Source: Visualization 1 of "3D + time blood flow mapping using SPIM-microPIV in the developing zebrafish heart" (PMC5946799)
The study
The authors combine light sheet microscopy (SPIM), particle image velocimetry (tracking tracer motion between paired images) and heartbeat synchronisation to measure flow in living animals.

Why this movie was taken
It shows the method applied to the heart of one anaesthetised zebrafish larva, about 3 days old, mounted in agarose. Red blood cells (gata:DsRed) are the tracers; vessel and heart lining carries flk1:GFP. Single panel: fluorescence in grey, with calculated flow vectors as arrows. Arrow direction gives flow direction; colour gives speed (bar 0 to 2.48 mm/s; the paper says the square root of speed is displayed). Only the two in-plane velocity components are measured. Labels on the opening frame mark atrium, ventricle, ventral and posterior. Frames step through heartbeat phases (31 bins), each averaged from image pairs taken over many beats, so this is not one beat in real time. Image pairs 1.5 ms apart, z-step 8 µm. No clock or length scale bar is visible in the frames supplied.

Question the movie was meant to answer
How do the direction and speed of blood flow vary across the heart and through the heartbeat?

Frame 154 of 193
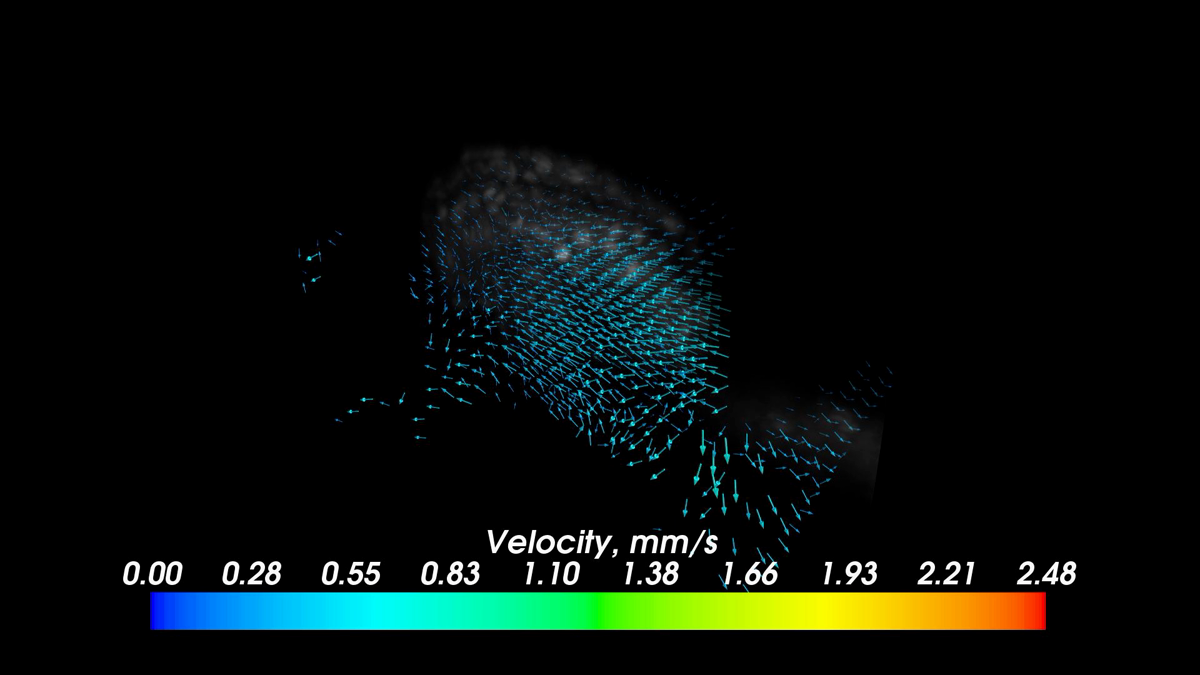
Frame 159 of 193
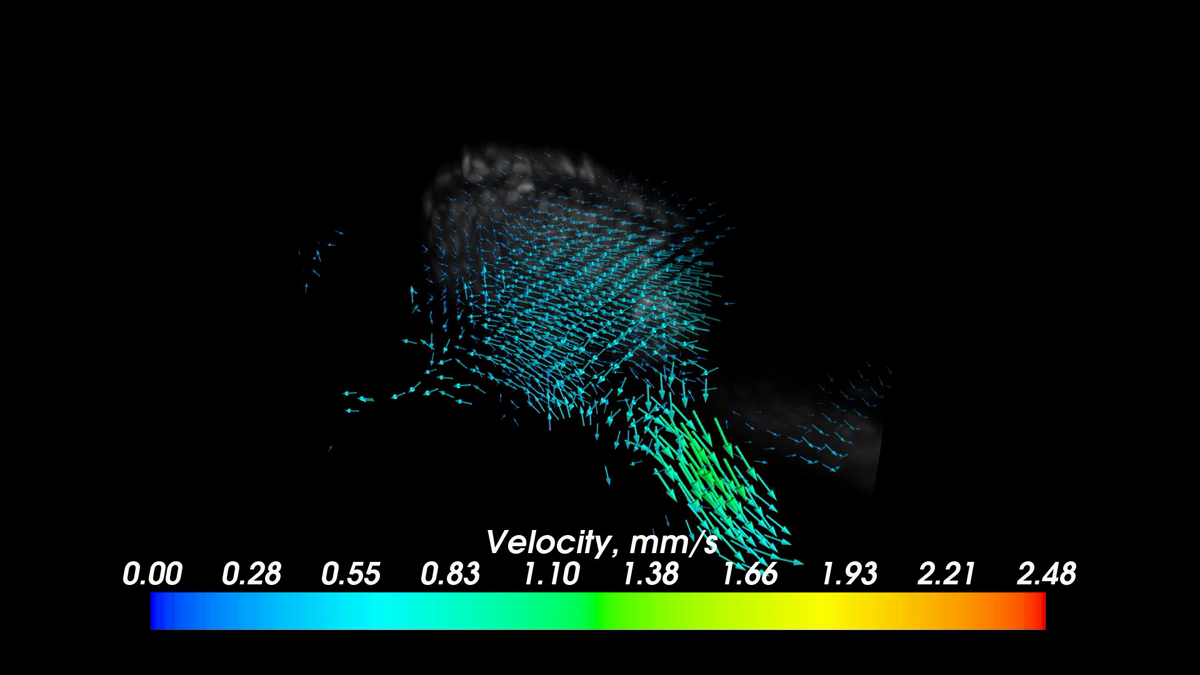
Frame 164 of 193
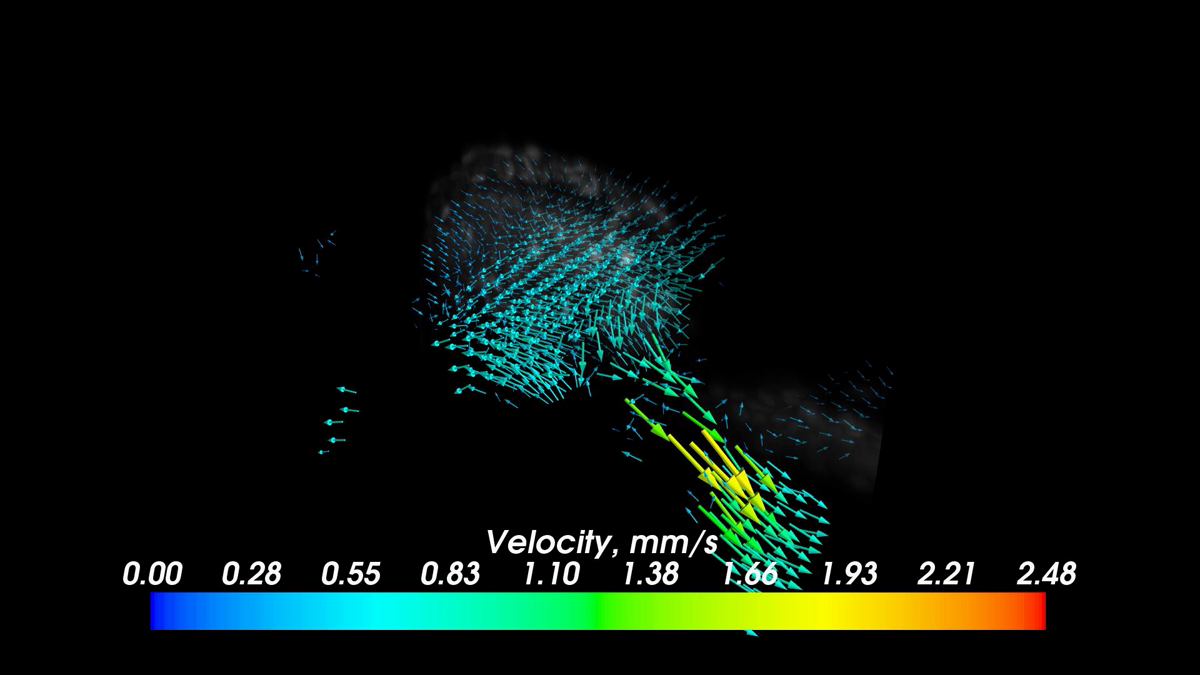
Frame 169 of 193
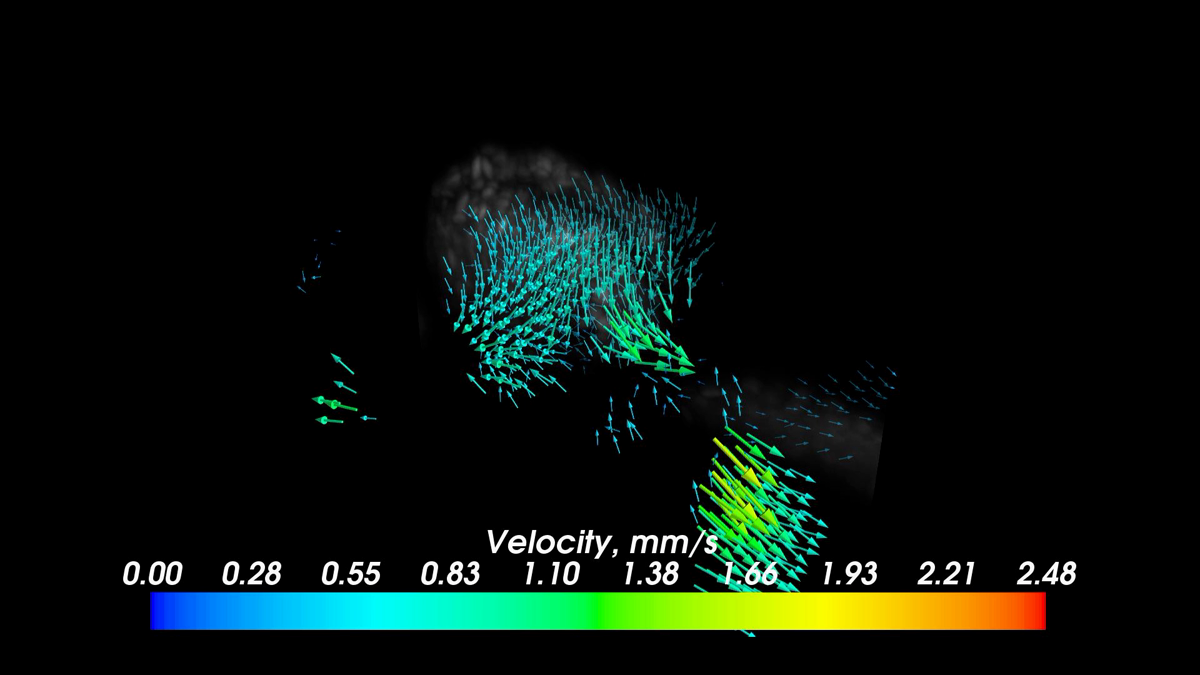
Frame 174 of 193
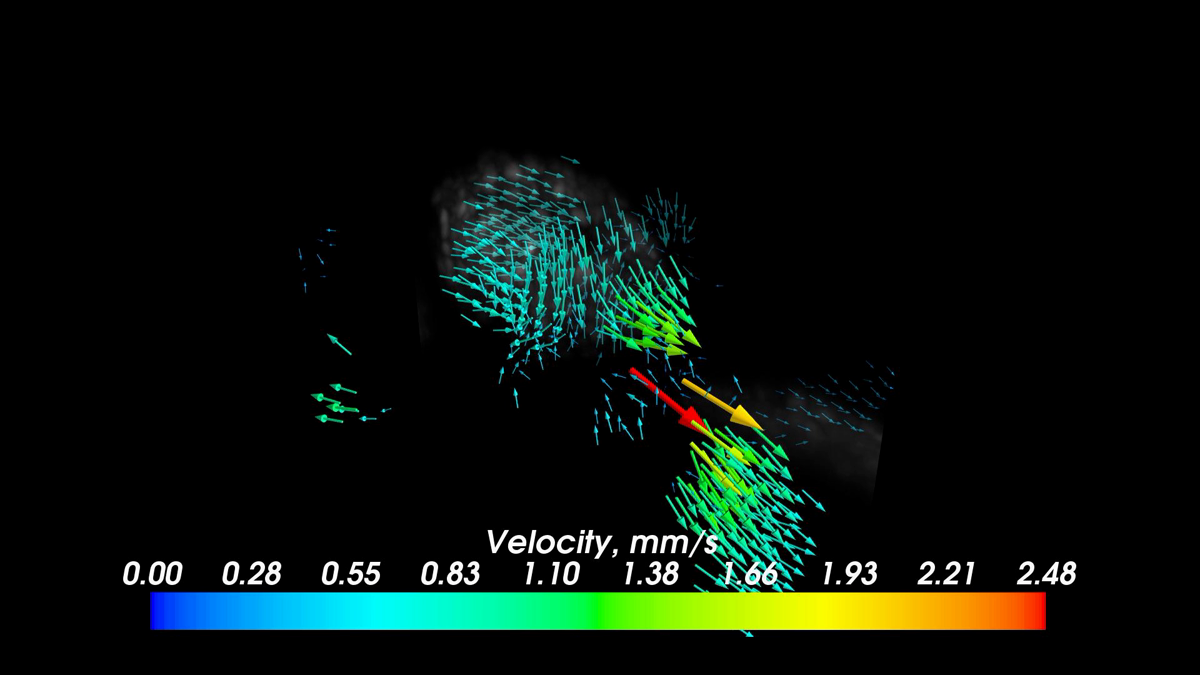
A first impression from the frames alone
A flow divide sweeps forward through the atrium and appears to set how much blood goes backward. Seen: the divide between outward and forward flow is at the inlet at 152-154, at the neck at 159, in the posterior atrium at 164 and mid-atrium at 169. By 174-179 nearly all mapped atrial blood runs posteriorly. Established: contraction starts at the venous pole. Inference: a simple peristaltic wave closing behind itself should push blood toward the ventricle. Here the venous end stays open, so the later anterior squeeze drives blood back. The divide may act as a moving readout of relative resistance at the two exits.

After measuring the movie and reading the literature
Flow reversal moves forward through the contracting atrium
In the one averaged heartbeat mapped in one 3-day zebrafish, blood in the squeezing atrium turns backward first near the vein, and the turning point moves forward through the chamber over about five or six of the 31 heartbeat phases.

Three tests that the mechanism needs could not be run: tracking the atrial wall, measuring the calcium wave or exit pressures, and pacing from the other end. Repetition is also untested, because the paper maps one averaged beat in one fish and its second movie shows a single phase of it. What follows is about that beat only.

When this atrium contracts, blood does not all turn at once. Arrows at the venous inlet swing outward first (151-156), then in the neck (161), then in the posterior atrium (166) and mid-atrium (171); by 176 most mapped atrial blood runs toward the vein, apart from a lower-left patch. Each picture is held for five frames, so this is six phase bins. A strict arrow count agrees: in 156 outward arrows are 8 of 8 at the inlet but 1 of 4 posterior-mid; in 166, 10 of 10 in the neck, 8 of 10 posterior-mid and 0 of 4 further forward; in 176, 24 of 28 further forward. The count is imperfect. Its controls are about 75-80% right, looser versions failed, bin 171 is mixed, and a second detector supports only 151-161 and loses the pattern later.

The paper's plots give the best independent check. A posterior window reverses near 5.55 rad and net flow through a mid-atrial plane near 5.78 rad, the order seen in the movie. The second is summed through depth, so a single-plane illusion is unlikely.

The economical reading is volume conservation: a shrinking chamber with two leaky ends must contain a place where flow parts. That is inference. One proxy for the wall shows the posterior limit moving in first, but another does not, so I cannot say that the divide follows a contraction wave. Jets near 2.5 mm/s show that the inlet is not sealed, yet vectors thin out there at 171, so 'stays open' is too strong. The divide can be a readout of how outflow is shared; that it sets the backward volume is unsupported.

The source reports regurgitation and calls late contraction 'complex and bidirectional'; it does not compare the two reversal times. Related papers place retrograde flow mainly at the atrioventricular canal, and one says the inflow wave prevents backflow at 20-30 hpf. What remains new is the ordered, forward-moving reversal: a real, modest detail of a known kind of flow.

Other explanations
(1) Posterior relaxation or re-opening draws blood back while the anterior atrium still contracts, about 15%: for, posterior coverage does not fall at the start of reversal; against, the right limit of the field is moving in. Undecided without wall tracking. (2) Back-pressure from the filling ventricle, a contributor not separable here: ventricular vectors grow during 174-184 (supplied frames); no pressure data. (3) Two-component or out-of-plane artefact, about 10%: against, depth-integrated flow through the mid-atrial plane also reverses, to about -2.7 nL/s, and at most 6 of 176 windows exceeded the authors' out-of-plane limit in any one plane and phase; for, vectors are missing or contradictory near the neck at 171-176, the authors call phases near full contraction least reliable, and blood leaving forward ahead of that plane is not measured. (4) Phase-averaging smear, under 5%: Fig. 10 shows little spread in phase.

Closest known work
Nearest: PMC5946799 itself (opened): same data, reports the regurgitation and contains the two reversal times; left as new is only the description of the ordered, forward-moving reversal. Next: PMC3751826 (opened, passages): zebrafish PIV/CFD with peristaltic atrial motion; reversal discussed at the AV canal, and at 20-30 hpf the inflow wave is said to prevent reversal into the inflow tract, unlike this fish at about 3 dpf. PMC2773122 (opened, passages): reversing flows sometimes visible in atrium and ventricle, most pronounced and scored at the AV canal. PMC7403774 (opened, passages): mouse heart tube, retrograde flow tied to wall-driven pressure gradients, resistance less influential; different species and chamber. PMC5769631 (opened, passages): valveless low-Reynolds pump model, reversing AV flow. PMC9409458, PMC8284633, PMC8794269 (opened, passages): related pumping, imaging and valves, not this. PMC5753120 (opened, no match for the words searched).

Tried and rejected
Loose template detectors: failed controls, signs not used. Strict template margin (call 38A): usable but about 75-80% right. Isolated-arrow detector (38B): used only for 151-161; outward control failed and later frames disagree. Arrow-field coverage as wall proxy: the two versions disagree. Frames as independent time points: rejected, 5-frame holds. Repetition in Visualization 2: not possible. Ten searches returned no direct description; openly licensed papers only.

